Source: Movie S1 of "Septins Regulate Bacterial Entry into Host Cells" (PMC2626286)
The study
Septins are GTPases that form filaments and are regarded as part of the cytoskeleton. The authors ask whether they have a role when invasive bacteria enter human cells that are not professional phagocytes, using imaging, siRNA and signalling assays.

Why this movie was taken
To follow a septin and actin live during the early steps of infection, alongside images of fixed cells. JEG-3 cells (human placental choriocarcinoma) were co-transfected with SEPT9-CFP (septin) and actin-YFP (actin, the reference marker) and infected with Listeria monocytogenes BUG 1641, a hyperinvasive strain with an InlB derivative anchored on its surface. The bacteria carry no stated fluorescent label. After a brief spin, cells were imaged at 37°C every 15 s for 15 min. Four unlabelled panels: apparently transmitted light (probably phase contrast), two grey fluorescence channels, and a red/green merge. Which channel or colour is SEPT9 and which is actin is not stated. The white arrowhead in the merge marks the site the authors followed. No scale bar or clock.

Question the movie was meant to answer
Where and when are SEPT9 and actin found, relative to a bacterium interacting with the host cell and to each other?

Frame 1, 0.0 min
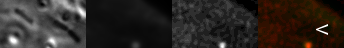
This is the thin margin of a JEG-3 placental cell meeting *Listeria* that carry an anchored InlB derivative. In other work, InlB binds the host receptor Met, whose signalling through PI3-kinase and Rac drives Arp2/3-dependent actin assembly, so the membrane zippers around the bacterium and actin later disassembles as it is internalised. Septins bind membranes and assemble into filaments and rings, often alongside actin. The experiment asks whether SEPT9 also gathers at the entry site, and whether it does so before, with or after actin.

At the start, the host has not visibly responded. Dark rods with the size and shape of *Listeria* lie over the cell, including two end to end, probably recently divided sisters, beside the marked site. Neither SEPT9 nor actin outlines them: one reporter is smooth and dim, the other mottled, perhaps partly from noise, and both fade beyond the cell edge. Both pools therefore look largely unrecruited here. The one compact spot, away from the marked site, appears in both channels near a refractile body; it could be a vesicle, an aggregate or autofluorescence, so it is not evidence of entry. The rods' position over the cell cannot show whether they are attached outside or already internalised, and the channels' identities remain unknown.

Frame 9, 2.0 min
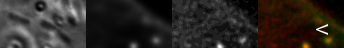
The host cell now begins to respond at one bacterium. A compact focus carrying both SEPT9 and actin forms near the outer end of the marked pair of *Listeria*, the end nearest the cell margin. In the smoother reporter it emerges gradually from about 1.0 min and rises steeply after 1.7 min, reaching nearly double its 1.7 min level by 2.0 min. The mottled reporter stays within its noise until 1.7 min and is clear at 2.0 min. Focus shifts at 2.0 min and may sharpen both, but the smoother focus was already growing. This could mean that one protein leads by up to a minute, but a weak early mottled signal would be hidden, so the order stays open.

Such local onset fits InlB-Met signalling driving actin assembly, with septin probably joining the membrane or the new filaments. The signal caps one end, so engulfment is not shown. The lone rod recruits neither protein.

The smoother reporter also strengthens along the margin and roughly doubles at the original spot, while the cell interior stays constant. The cell is therefore probably changing at several places, although height and focus could contribute.

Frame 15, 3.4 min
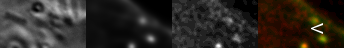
The host now builds up the recruited patch and adds a second one. At the outer end of the marked *Listeria*, the smoother reporter brightens markedly until about 2.7 min, then levels off and eases slightly. The mottled reporter stays there but flickers without a clear gain, having reached its full level at once. The original spot gains only about 15% in the smoother reporter, so the steeper rise at the bacterium is local recruitment. SEPT9 and actin therefore share the site but do not accumulate in proportion.

A second focus, faint at 2.0 min, roughly doubles in the smoother reporter beside a small body just inside the margin, and the mottled reporter is present there in every frame from 2.2 min. This body could be another bacterium seen obliquely, a ruffle or a vesicle. The lone rod still recruits neither protein, so the response stays local.

Allowing for drift of the whole field, the marked bacterium and its patch move slightly inward together while the rod's contrast fades. This could be early uptake or a change in height or focus. Neither protein surrounds the rod, so internalisation remains unproven.

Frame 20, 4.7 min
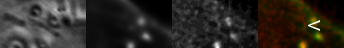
The host cell now carries the recruited patch inward with the marked *Listeria*. After allowing for slight field drift, patch and rod slide steadily along the rod's long axis, by roughly a fifth of a bacterial length, while the lone rod and the other two foci barely shift. This strengthens the earlier hint of movement and suggests the patch is coupled to this bacterium.

Cortical actin flow probably draws in the attached or partly wrapped bacterium; uptake itself could contribute. The patch trails like an actin comet, but the movement is far slower than typical *Listeria* actin-tail motility, and no tail extends.

Recruitment has plateaued: SEPT9 and actin both stay at the trailing end, without spreading into a visible collar. The second focus keeps both proteins in every frame, so it too is a real accumulation. The marked rod looks thinner and fainter, consistent with sinking or tilting, but focus also varies, so internalisation remains unproven.

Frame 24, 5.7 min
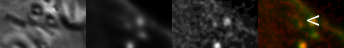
The host cell now begins to dismantle the recruited patch while a new recruitment site builds farther along the marked *Listeria*. At the outer end, both reporters fade from about 4.9 min. By 5.7 min the smoother one keeps roughly half of its signal above the cell interior and the mottled one somewhat less, though it is still detectable. The original spot stays bright in the smoother channel, so bleaching or general defocus is unlikely to explain the loss, though a local height change could. The mottled protein probably leaves slightly faster, but its noise weakens that comparison. In other work, actin disassembles as uptake completes; here completion is not visible.

The new focus, barely detectable in the smoother reporter at 4.7 min, lies about where the two sister rods meet. It strengthens, with a small mottled signal that rises above noise in frame after frame, and shifts inward with the bacteria. Recruitment may be following an advancing entry cup, or starting separately on the inner sister; no collar is resolved. The second focus near the margin keeps both proteins, and the lone rod still recruits neither.

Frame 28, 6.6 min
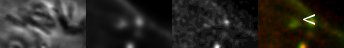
The host cell shifts its recruitment from the outer end of the marked *Listeria* to the newer site inward along the pair. There the smoother reporter brightens and broadens in every frame, nearly doubling above the cell interior and becoming elongated by 6.6 min. The mottled reporter is also there in every frame but grows much less. Both SEPT9 and actin gather there, again not in proportion. The old outer patch meanwhile fades to about a quarter of its former strength, while the original spot stays bright, so this is local turnover.

The marked bacteria slide inward by about a quarter of a rod length, narrowing the gap to the nearly stationary lone rod, and the new focus travels with them at a similar rate. This suggests it is coupled to the bacteria rather than sweeping along them; the earlier idea of an advancing cup is possible but not required. Cortical flow or uptake forces could drive the movement.

The focus near the margin keeps both proteins at a steady level. No collar closes around a rod, and changing focus alters the rods' contrast, so entry remains unproven.

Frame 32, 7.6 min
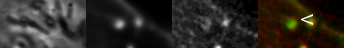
The host cell now concentrates its response at the inner site on the marked *Listeria*. The smoother reporter there doubles again and rounds from an elongated patch into a compact focus, the brightest in view by 7.6 min. The mottled reporter increases too: it rises well above noise as a short streak at 7.1 min and by 7.4 to 7.6 min lies as a loose curve around the margin-facing side of the smoother core. SEPT9 and actin therefore share this site but begin to differ in arrangement. That could be an early septin or actin collar, but each single frame is too noisy to call it one.

At the focus near the margin, both reporters hold nearly steady while the inner site grows, so the new recruitment is specific to the marked bacteria. The original spot fades as it slips out at the border of the view, so its loss need not mean disassembly. The old outer patch is essentially gone.

The marked pair now nearly touches the lone rod, which still recruits neither protein. Fold-like contrast beside the pair is lost within 15 s, perhaps through ruffle collapse or a height or focus change; uptake remains unproven.

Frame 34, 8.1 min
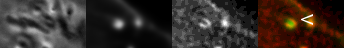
The host cell now organises the two recruited proteins differently at the inner site on the marked *Listeria*. The mottled reporter, a loose curve at 7.6 min, forms an arc along the margin-facing side at 7.9 min and a nearly closed ring with a dim centre by 8.1 min. The smoother reporter stays a compact focus inside it, at its peak brightness. This strengthens the earlier collar idea: the ring protein seems to arrange itself around an existing patch. In phagocytes, septins form collars at the base of the phagocytic cup (PMC5104955), so the ring is probably SEPT9 and the core actin, though channel identity remains a guess. The ring could encircle the bacterium's attached end or the rim of an entry cup.

The mottled signal also rises over the whole cell and cortex at 8.1 min, just after the original spot, the brightest object in that channel, has largely left the view. The display is scaled to its brightest point, so this is not new septin; the ring shape and its strength relative to the margin focus are better evidence.

The margin focus shows no real gain in either reporter and forms no ring. The bacteria scarcely move, so internalisation remains unproven.

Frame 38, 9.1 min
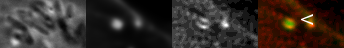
The host cell keeps the two-protein structure in place. The mottled reporter looks different from frame to frame, as a broken ring or two short bands, but the frames agree far better with one common shape than noise would allow. The shape is two bands roughly parallel to the marked *Listeria*, about half a bacterial length long, a little more than one rod width apart and joined at the margin-facing end. A collar sectioned lengthwise would look like this, so the presumed SEPT9 may form a short sleeve around the bacterium, although channel offset still limits this. The smoother reporter, presumably actin, stays inside and dims only slightly, as does the margin focus, while it creeps inward.

An elongated zone beside the ring stays dim in the mottled reporter, as it was in the preceding minutes. An organelle or a bacterium pressed into the cell could exclude cytosolic protein this way, but this is a guess.

The lone rod, which blended into the marked pair, is resolved separately from 8.6 min, through a small movement or a change in focus. The marked rod's contrast fades at 9.1 min, but a focus change could explain this; entry remains unproven.

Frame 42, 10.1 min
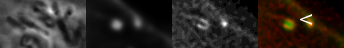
The host cell holds the septin sleeve in place while the core inside it begins to weaken. The mottled reporter, presumably SEPT9, keeps the same outline: two bands joined at the margin-facing end and open at the inner end. The gaps that come and go are no larger than noise, so rearrangement of the sleeve is not shown. Its strength relative to the margin focus is about as high as it becomes. The smoother reporter, presumably actin, loses roughly a tenth of its brightness by 10.1 min, while the margin focus does not dim over the same minute. Septin filaments can thus keep a fixed form around an actin core that is already starting to turn over.

The assembly lies over the marked *Listeria*, near where the sisters meet, with its bands roughly parallel to them, still consistent with a short collar. The pair's contrast returns at 9.3 min, so its fading at 9.1 min was probably a focus change, not uptake. The dim zone lies beside rather than over the rods, weakening the idea that a bacterium excludes the reporter.

The margin focus stays rich in the mottled reporter, without a ring. Inward movement has essentially stopped, and entry remains unproven.

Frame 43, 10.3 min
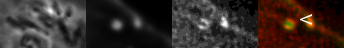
The host cell keeps the assembly on the marked *Listeria* in place over these 15 s, but its core weakens a little more. The smoother reporter, presumably actin, loses about another tenth of its brightness while the margin focus does not dim. The mottled reporter, presumably SEPT9, looks more fragmented than at 10.1 min, yet its outline still matches the open-ended sleeve of the last two minutes, so only noise need have changed. An actin core starting to disassemble inside a stable septin sleeve is the simplest reading.

At the margin focus, the mottled reporter looks brighter and more elongated, but the signal rises over the whole cell in step, so display scaling explains the brightening and no added septin is shown.

The marked bacteria stay essentially in place and still visible, so recruitment has outlasted the inward movement, and entry remains unproven.

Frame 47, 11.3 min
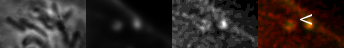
The host cell now dismantles the core of its assembly on the marked *Listeria*. The smoother reporter, presumably actin, dims in every frame, faster than before, and by 11.3 min keeps less than a third of its peak, without moving away. The margin focus loses little, so bleaching or general defocus is unlikely to explain the loss; a local height change remains possible.

The mottled reporter, presumably SEPT9, keeps both its sleeve outline and its strength relative to the margin focus until 11.1 min, when the core has already lost more than half of its signal. At 11.3 min it is weaker and patchier, but the outline is still there. The presumed septin therefore outlasts much of the actin and may be held by the curved membrane rather than by the actin core alone. The outer patch probably lost its proteins in the opposite order, so the sequence is not fixed.

In other work, actin around InlB-coated beads is transient and its depolymerisation is needed for effective uptake (PMC5960701), which would fit. However, the outer rod pales and then regains contrast without changing place, so completed entry remains unproven.

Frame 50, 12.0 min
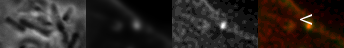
The host cell continues to remove the core of the assembly on the marked *Listeria*. The smoother reporter, presumably actin, dims in every frame and keeps only about 15% of its peak by 12.0 min, still visible as a faint spot, while the margin focus loses much less. The decline stays steady although the rods pale and regain contrast, so it is better explained by actin depolymerising than by a focus change.

The presumed SEPT9 lags behind. The mottled reporter still outlines a ring open on one side at 11.6 and 11.8 min, with more than half of its earlier strength relative to the margin focus, when the core is down to about a fifth. Septin filaments, probably stabilised by curved membrane, can therefore keep their shape with little actin inside. At 12.0 min the ring is faint and broken, and it has weakened relative to the margin focus as well as in absolute terms, so its own disassembly has probably begun, about a minute behind the core.

The marked bacteria remain in place; completed entry is still unproven.

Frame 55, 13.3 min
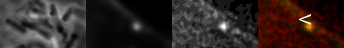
The host cell finishes dismantling the assembly on the marked *Listeria*. The presumed actin core is faint at 12.3 min, barely detectable at 12.5 and lost in the cell background by about 13.0. The presumed SEPT9 weakens along with it: a trace of the outline remains at 12.3 and 12.5 min, and nothing stands out from 12.8 min. When the mottled signal rises across the cell at 13.3 min, the ring does not return, so its disassembly is now well supported. Septin therefore kept its shape as actin declined, but did not persist as a lasting coat; the last of both pools disappears at almost the same time.

The margin focus stays bright in both reporters, so this is local turnover, probably as Met-driven actin assembly ends or the curved membrane reorganises. That would fit completed uptake, but also an abandoned attempt: the marked rods remain in place, with the outer one paling at 13.0 min and partly recovering, so entry remains unproven.

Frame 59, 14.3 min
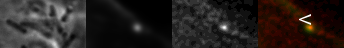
The host cell does not rebuild its assembly on the marked *Listeria*. Neither the presumed actin core nor the presumed SEPT9 ring returns in any frame, and the scattered mottled signal there does not persist. Dispersal has now lasted more than a minute, so it looks like the end of a recruitment cycle rather than a brief dip.

The margin focus keeps both proteins and moves only with the slow drift of the whole field, so the cell can still hold SEPT9 and actin locally. Its long life contrasts with the transient patches on the marked bacteria, suggesting a stalled site or a stable structure unrelated to entry.

The marked rods stay in place. They pale at 13.5 min, recover, then look softer by 14.3 min while the lone rod, which still recruits neither protein, stays dark and sharp. The marked pair may therefore lie at a different height, as engulfed bacteria could, but earlier paling reversed, so entry remains unproven.

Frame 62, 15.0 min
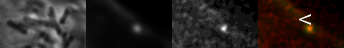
The host cell ends the movie without rebuilding its assembly on the marked *Listeria*. Neither the presumed actin core nor the presumed SEPT9 ring reappears there, while the margin focus keeps both proteins; its mottled signal swells at 14.8 min and shrinks again by 15.0, no more than its usual flicker. The absence at the marked site has now lasted about two minutes, supporting a finished, local recruitment cycle.

The cell's relief beside the marked pair changes between 14.3 and 14.5 min: a bright, fold-like line gives way to an arched contour with dark bodies beneath it, which then largely persists. Membrane or vesicles may have rearranged without new detectable SEPT9 or actin, although a focus shift could contribute. The marked rods again form a more continuous dark band, so their softness at 14.3 min is weaker evidence of engulfment than the last note suggested.

Overall, SEPT9 and actin gather transiently at the same bacterium, probably as ring and core, but completed entry is not shown.

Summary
*Listeria* carrying an anchored InlB derivative contact the margin of a JEG-3 cell. In other work, InlB activates Met, which drives local actin assembly and membrane zippering. Here SEPT9 and actin join short-lived patches at one pair of bacteria. At 0 min neither protein is enriched there. At the pair's outer end the smoother reporter, presumably actin, emerges from about 1.0 min, and the mottled reporter, presumably SEPT9, is clear at 2.0 min. The patch then travels inward with the bacteria, probably drawn by cortical flow or uptake forces. From about 5 min it fades while another builds farther along the pair. By 7.6 min this is a compact actin core, with a mottled curve around its margin-facing side. From 8.1 min the mottled reporter forms a ring or short sleeve, open at its inner end, whose shape stays the same for over three minutes. The core weakens from about 10 min and is half gone by 10.8 min; the sleeve is half gone only at about 11.9 min. Both have dispersed by about 13 min and do not return. A focus near the margin keeps both proteins, and the lone rod recruits neither, so the response is local.

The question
Partly answered. SEPT9 and actin gather transiently at the same bacteria, first at the outer end (about 1 or 2 to 6 min), then at an inner site (about 5 to 12.5 min). Their arrangement differs: one protein forms a core and the other a sleeve around it, about half a bacterial length long and a little more than one rod width across. At 11.8 min the core keeps about a fifth of its peak while the sleeve keeps more than half of its strength relative to the margin focus. Calling the sleeve SEPT9 is a guess, because the channels are not identified. Noise hides which protein arrives first, although the smoother one is detected first at the outer site. The mottled channel is displayed relative to its brightest point in each frame, so only its shape and its ratio to other structures can be compared over time. One bacterial pair, uncertain focus and no inside/outside label mean that neither completed entry nor a need for septin is shown.

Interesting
1. The sleeve outlasts the core by about a minute and does not shrink as the core dims. If it is SEPT9, septin may be held by curved membrane rather than by actin alone. Confidence: high for the sequence at this site, low for the cause. Test: identified channels, high-resolution 3D imaging, and acute actin depolymerisation after sleeve formation.

2. The same bacterial pair receives two successive patches, the first fading as the second builds, and only the second develops a sleeve. Each sister may trigger its own response, or a first attempt may fail before another starts. Confidence: high for succession, low for mechanism. Test: a membrane probe, labelled bacteria and inside/outside staining, comparing single with paired bacteria.

3. The margin focus keeps both proteins for over ten minutes while the marked assembly disperses. It may be a stalled entry site on another bacterium, or a stable adhesion or vesicle. Confidence: high for persistence, low for identity. Test: correlative electron microscopy with Met and adhesion markers, FRAP for turnover, and uninfected or Met-inhibited controls.

